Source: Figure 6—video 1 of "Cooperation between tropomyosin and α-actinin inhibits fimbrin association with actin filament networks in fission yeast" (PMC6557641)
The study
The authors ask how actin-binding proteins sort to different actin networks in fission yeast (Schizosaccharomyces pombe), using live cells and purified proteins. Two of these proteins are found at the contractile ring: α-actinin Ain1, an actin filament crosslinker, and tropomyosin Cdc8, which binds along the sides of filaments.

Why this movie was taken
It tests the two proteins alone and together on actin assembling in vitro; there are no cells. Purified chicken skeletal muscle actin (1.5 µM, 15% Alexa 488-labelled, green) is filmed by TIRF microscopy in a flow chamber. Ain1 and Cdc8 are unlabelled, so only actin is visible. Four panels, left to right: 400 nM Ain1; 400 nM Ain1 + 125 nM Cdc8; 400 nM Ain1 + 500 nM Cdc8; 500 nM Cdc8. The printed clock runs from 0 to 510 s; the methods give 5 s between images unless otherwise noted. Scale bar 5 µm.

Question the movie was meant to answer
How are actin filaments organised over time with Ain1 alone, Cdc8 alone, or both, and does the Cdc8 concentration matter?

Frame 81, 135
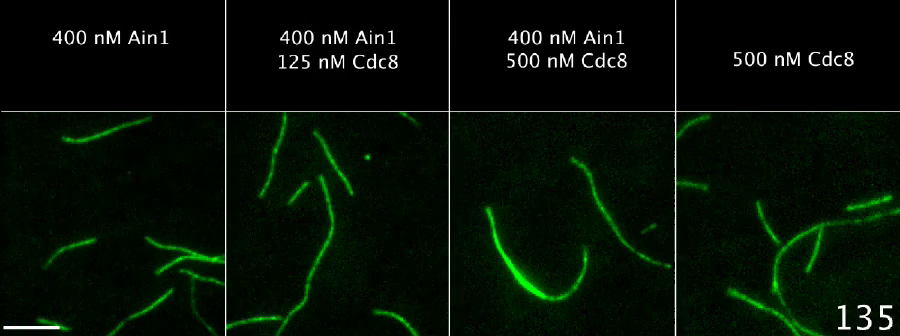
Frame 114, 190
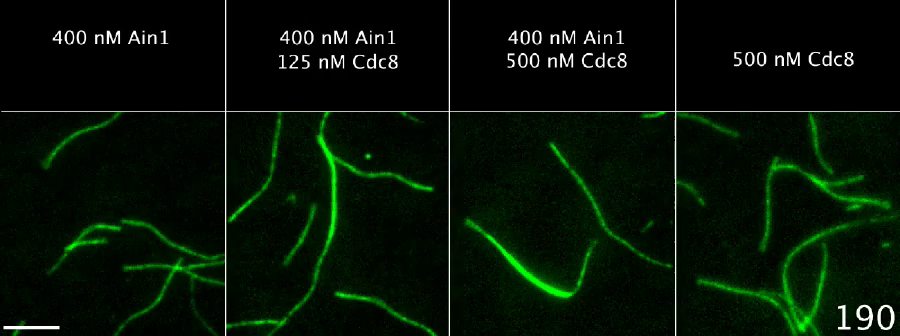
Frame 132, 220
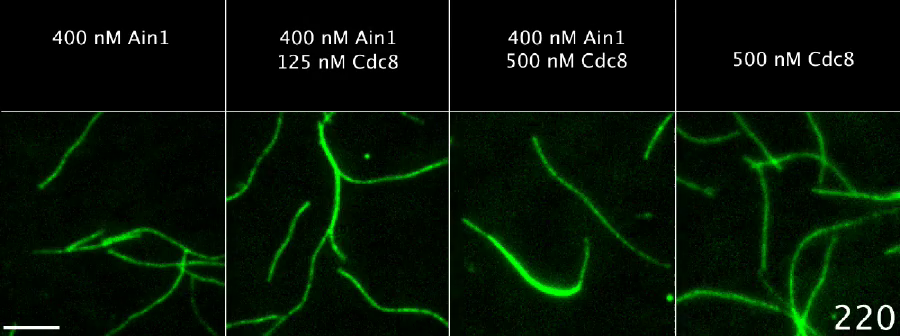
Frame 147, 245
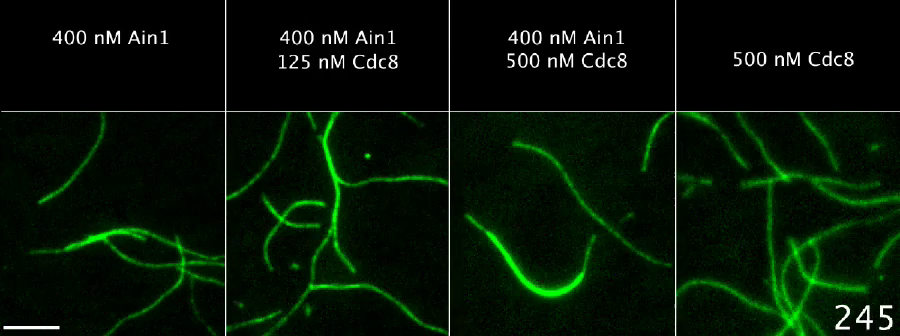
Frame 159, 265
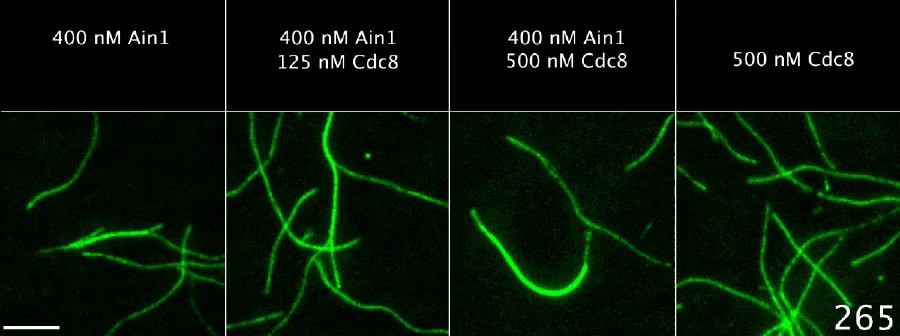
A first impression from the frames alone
Bundle length stalls while overlap spreads, then both ends lengthen: the pattern expected of two filaments that met barbed end to barbed end and grew past each other. Frames: two filaments of roughly 7.5 and 8 µm meet tip to tip at clock 80-100. By my rough readings from the sheets, the arms then stay near 10-11 µm (left) and 5-6 µm (right) from about 160 to 330, while the thick part spreads toward both tips. Once it has nearly reached the tips (about 330-360) both arms lengthen: the right gains roughly 4-5 µm by 435, about 0.04 µm/s, and the left gains a few µm. Established: actin grows mainly at barbed ends, at roughly this rate in 1.5 µM actin. Inference: the outer tips were slow pointed ends and the barbed ends faced each other. Each would need about 200 s to cross an 8 µm partner, predicting renewed lengthening near clock 300, close to what is seen. The notes treated only the first phase. This would make Ain1/Cdc8 bundles antiparallel from a head-on encounter, the geometry myosin can contract.

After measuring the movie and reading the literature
Actin filaments met head-on and grew past each other
In one filmed event, speckle marks show that the growing ends of two actin structures faced each other, met and grew along one another for about 200 s, so the bundle contains opposite-pointing filaments and lengthened strongly again only after each growing end had passed its partner's far end.

Untested first: there is no barbed-end label, sliding after 240 s could not be tested, and no Ain1-alone or Cdc8-alone event was measured, so the need for either protein is unknown.

With 400 nM Ain1 and 500 nM Cdc8, a left structure (A) and a middle filament (B) meet end to end at about 80-100 s and become a U-shaped bundle. The first reader inferred that their barbed ends faced each other. Speckles in the sparsely labelled actin allow a direct test. Before contact, A's speckles keep their place from its upper end and B's from its right end (20 s correlations 0.41 against -0.01, and 0.70 against -0.27). Each therefore adds actin at the end facing the other. A's evidence is weaker, with scattered shifts before 50 s. That the fast end is the barbed end is established kinetics, not a label.

After contact a bright overlap spreads both ways, at 0.044 um/s to the left and 0.039 um/s to the right, while total length nearly stalls, creeping 1.5-2 um by about 310 s. It then rises at 0.087 um/s. The edges reach the tips at about 290-310 s and 325 s; crossing 8.2 and 9.0 um partners predicts about 285 and 330 s. Marks on A and B keep their spacing within about 0.36 um to 240 s, so the overlap grows by polymerisation over that period, unlike anillin bundles, which slide.

'Two filaments' needs correcting. Unclipped flank brightness suggests that A was already two or three parallel filaments and B one. The right extension is as bright as A's growing end and the left as dim as a single filament. Distance from the glass could mimic part of this, and the overlap is dimmer than simple addition predicts. Growth was also slower before contact than after, unexplained.

Stall-then-lengthen appears in 2 of 2 events measured: this one and Figure 5-video 1 with Ain1. Polarity was measured in one. Figure 8-video 1 was only viewed.

The source paper plots the spreading as tent-shaped kymographs (Figure 8) and shows stills of both events (Figures 6 and 5), but no polarity or delayed lengthening was found. Its one antiparallel passage concerns the ring's needs. Mixed polarity is expected of alpha-actinin bundles, and the closest Ain1 paper could not be read. The event is real and well explained: an expected geometry made visible, with its frequency unknown.

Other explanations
1. Parallel meeting or zippering with outer tips as the growing ends (3%): against it, speckle polarity of both partners and near-stalled tips. For it: only the slow creep.
2. Sliding or overlap expansion, as with anillin (3%): it would shorten the total and bring A and B marks together; total fell by no more than about 0.6 um around contact and spacing held within about 0.36 um to 240 s, including an early drop of about 0.3 um. Untested after 240 s.
3. New filaments landing or annealing along the U (2%): does not predict two steady edges or lengthening as each reaches a tip.
4. Artefact - clipping, focus, translation (under 2%): the bundle is clipped, but edges and lengths survive, the bend is stationary from about 210 s, and a second movie shows the same sequence.
5. For the brightness steps only: A lying closer to the glass rather than being several filaments (25%).

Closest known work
Nearest opened: PMC6557641 itself (source paper) - same movie, tent kymographs and dotted bundled regions; left as new is the speckle polarity, the stall and resumption, and the mixed stoichiometry, in one event.
PMC10046292 (review, opened in passages): bundlers such as alpha-actinin organise mixed-polarity bundles, with parallel and antiparallel bridges in 2D arrays; no live head-on Ain1/Cdc8 event in the passages read.
PMC8319318 (anillin, opened in passages): overlap grows by sliding regardless of polarity; here it grows by polymerisation, no sliding detected to 240 s.
PMC5404920 (opened by keyword): no antiparallel passage found.
PMC8054911 (search abstract only): alpha-actinin cross-links antiparallel actin in muscle.
Not readable: Li et al. 2016 on Ain1 (the id I tried, PMC4884072, is not in the open collection) and Winkelman et al. 2016 (full text not found); either may already report bundle polarity.

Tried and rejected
First left-edge fit locked onto a fixed brightness step after 240 s and was replaced by change-point fits. Cumulative speckle tracking after 240 s was corrupted by the moving edges; a replacement sliding test with a mismatched control did not discriminate, so no late claim is made. Peak and integrated brightness were compressed by clipping; flanks used instead. 'Arms stay constant' rejected in its strict form (slow creep). 'Two single filaments' not favoured. Arm lengths from the bend replaced by tip-to-mark lengths. Figure 8-video 1 viewed only.

